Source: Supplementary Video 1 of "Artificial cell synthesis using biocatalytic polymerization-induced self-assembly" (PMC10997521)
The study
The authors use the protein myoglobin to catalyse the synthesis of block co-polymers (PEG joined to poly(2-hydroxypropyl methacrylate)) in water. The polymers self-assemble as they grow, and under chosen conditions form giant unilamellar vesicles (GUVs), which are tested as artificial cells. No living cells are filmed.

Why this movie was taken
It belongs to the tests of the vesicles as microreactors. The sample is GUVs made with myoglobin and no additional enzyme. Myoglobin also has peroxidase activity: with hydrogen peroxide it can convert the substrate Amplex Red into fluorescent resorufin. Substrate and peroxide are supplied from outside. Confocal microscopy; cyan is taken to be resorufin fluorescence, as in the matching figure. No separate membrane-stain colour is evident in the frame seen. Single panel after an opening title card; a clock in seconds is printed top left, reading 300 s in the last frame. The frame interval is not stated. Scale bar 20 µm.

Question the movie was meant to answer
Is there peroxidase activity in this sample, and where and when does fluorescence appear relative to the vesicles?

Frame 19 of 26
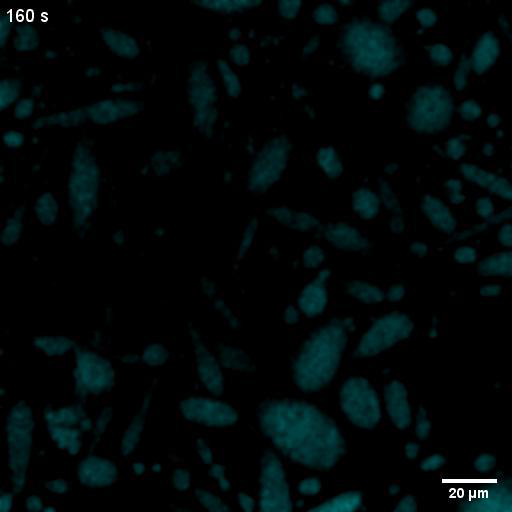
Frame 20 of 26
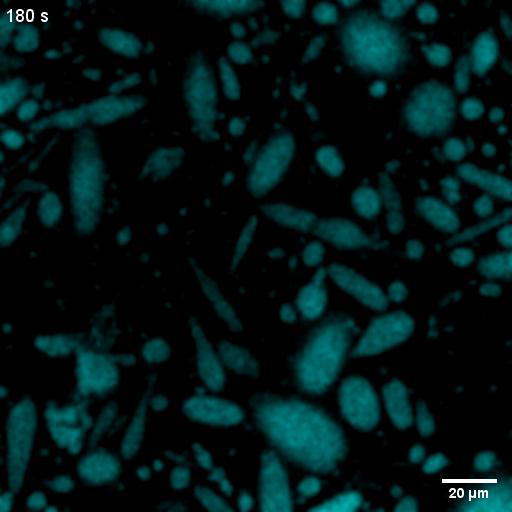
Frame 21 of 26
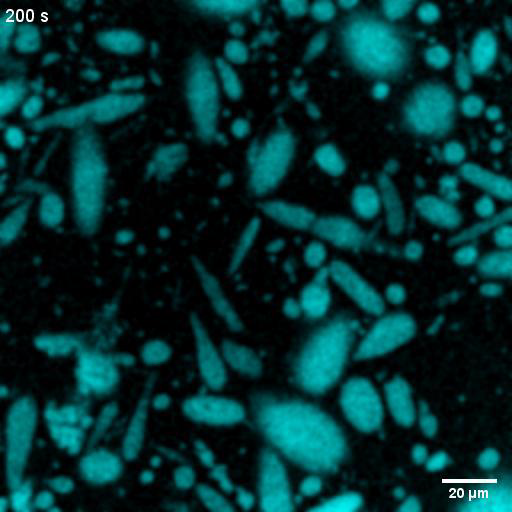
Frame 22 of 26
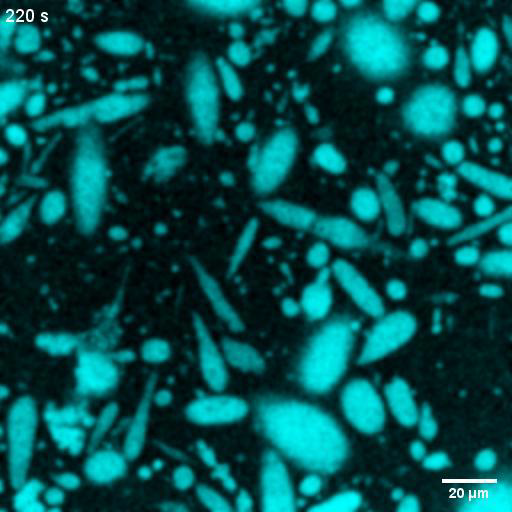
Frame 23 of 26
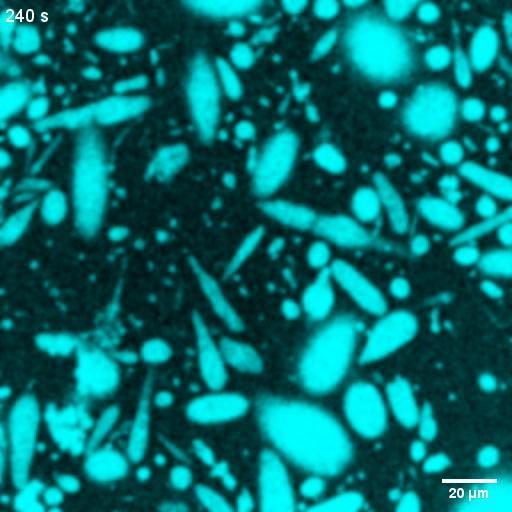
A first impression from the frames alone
Early fill, late water and apparent lag may all come from one steady reaction with a modest inside-to-outside ratio and a display offset. Seen: interiors rise by similar steps from about 160 to 220 s. The water stays near black until about 200 s, then rises in steps that look only moderately smaller and do not slow. Inference: if displayed signal is true signal minus a fixed black level, a constant interior/water ratio gives two straight lines with different start times. By eye the water steps are perhaps two thirds of the interior steps, and the lines start near 140 and 200 s. A ratio of about 1.5 then extrapolates both back to near time zero. That would mean no real lag and no accumulation phase before leakage, with dye exchanging quickly and only mildly enriched inside. The earlier impression of strong retention would be largely a display effect. These are visual estimates and gamma is unknown.

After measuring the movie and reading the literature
Late glow outside vesicles may be display effect
In this one movie the dye seems to fill the vesicles first and leak out later, but pixel noise suggests a hidden black level was subtracted, so the water may already have been glowing at about a quarter of the inside level while it still looked black; the signal inside was also speeding up, not rising steadily.

The tests that would settle this, raw files and resorufin added from outside, cannot be run here, and there is no second movie. What follows rests on noise in one compressed video.

The movie seems to tell a simple story: myoglobin vesicles fill with resorufin from about 140 s, the water stays black until about 200 s, then dye leaks out. The first reader suspected that the delay came from the display. The idea survives in part; the numbers do not.

Seen. Interiors do not rise by similar steps. They accelerate in 33 of 33 large vesicles (7, 35, 82, 141, 202 at 140-220 s), then saturate softly. Object-free water reads 4, 20, 43, 68, 96, 126 at 200-300 s and never slows. Straight-line starts are near 150 and 205 s, but steps differ by 2-2.6, not 1.5.

Is displayed black really zero? Water noise grows linearly with brightness and points to a true zero about 36 levels lower (26-47). Simulated compression widens this to about 15-60 and excludes 160 or more; the reader's model needs 288.

With 36 levels restored, interior signal is about four times the water, and the ratio changes by no more than 15% between 200 and 220 s in 30 of 33 vesicles. This is fragile: at offset 25, 14 of 33 fall, and at 15 all 33 fall. After 220 s interiors clip, so I followed the blur halo around big vesicles, whose excess over nearby water cancels any offset. It keeps pace with corrected water in 8, 6 and 7 of 9 vesicles at 240, 260 and 280 s, but in only 3 of 9 at 300 s, where 6 of 9 fall by over 20%. Farther shells scatter more. A real late drop in the ratio is therefore possible.

Inferred. The separate 'fill, then leak' phase may be in good part a black-level effect (about 45%). Real delayed escape remains a serious rival, and brightness alone cannot tell an offset from a real leak gap. The acceleration is not an offset effect: in 33 of 33 vesicles the corrected signal at 140 s lies below a straight line from clock zero. Bulk data in Fig. 4b rise about linearly from zero, so slow reagent arrival is plausible but untested.

The paper states the lumen-first sequence and allows contrast adjustment, but plots no ratio. Fig. S23a shows the same field with water above black; Fig. 4c shows black water. The nearest known work found polymer-rich lumens that slow and adsorb a small dye. What is left as new is a tentative four-fold resorufin signal ratio and a caution about reading leak delays from adjusted movies.

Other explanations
A. Real delayed escape with small or no offset (the paper's wording), about 25%. For: with offset 0-15 the ratio falls in 33/33 vesicles. Against: noise points to 36; in simulation a true 0 read 19 at most.
B. Offset plus a real production-leak gap (interior = K x water + gap), about 40% that a gap contributes materially; overlaps the main claim. From brightness alone offset and gap are algebraically identical, (K-1)b + gap; only the noise separates them. The late halo shortfall (6/9 at 300 s) fits this.
C. Reader's exact version (ratio 1.5, origin zero, offset 288), under 3%. Simulated true 160 never read below 72, the movie reads 36-40; interiors accelerate in 33/33.
D. Display gamma in place of an offset, about 10%. A power law (exponent 0.55) fits the water noise worse (SSE 1.60 against 0.018, five points). Gamma would make true contrast larger.
E. Drift, splicing: whole-field shift under 2 px, continuous morphology; rejected as main cause, although single vesicles move 1-5 px and disturb halos.
F. Out-of-focus vesicle light in the water: probably present, untested; would make 4 a lower bound.

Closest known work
Nearest: PMC12078863 (opened), the bioPISA follow-up. Same: vesicles of the same kind, a small dye entering them, polymer-rich lumen (about 15-20 w/v%) that slows and transiently adsorbs it. Differs: Alexa 488, FCS in two vesicles, no hit for resorufin; its inside:outside ratios are for eGFP. Left as new: a signal ratio near 4 for resorufin in this movie and the point that the apparent leak delay depends on the display black level.
PMC10997521 (opened; source): same movie, early lumen signal then outward diffusion, no ratio or offset test.
PMC13019673 (opened in part): permeable PBO polymersomes with HRP, bulk colorimetric assay; no inside/outside time course in the passages read.
PMC13173656 (opened in part): permeable giant polymersomes with NADH made inside; no product ratio in the passages read.
The source's ref. 15 (permeable PISA mPEG-PHPMA vesicles) was not found in the open collection, not read.

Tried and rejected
Vesicle-against-vesicle regression for the offset: too wide (56, CI 15-85; 129, CI 12-339). Small unclipped objects to 300 s: they move and traces jump. Interior noise above about 200 levels: suppressed by saturation. First loose water mask: contaminated by particles (skew 1-2), replaced. Halos with drift above 3 px: dropped. Without registration the halo result is similar. Pixel values of S23a: not available to scripts.

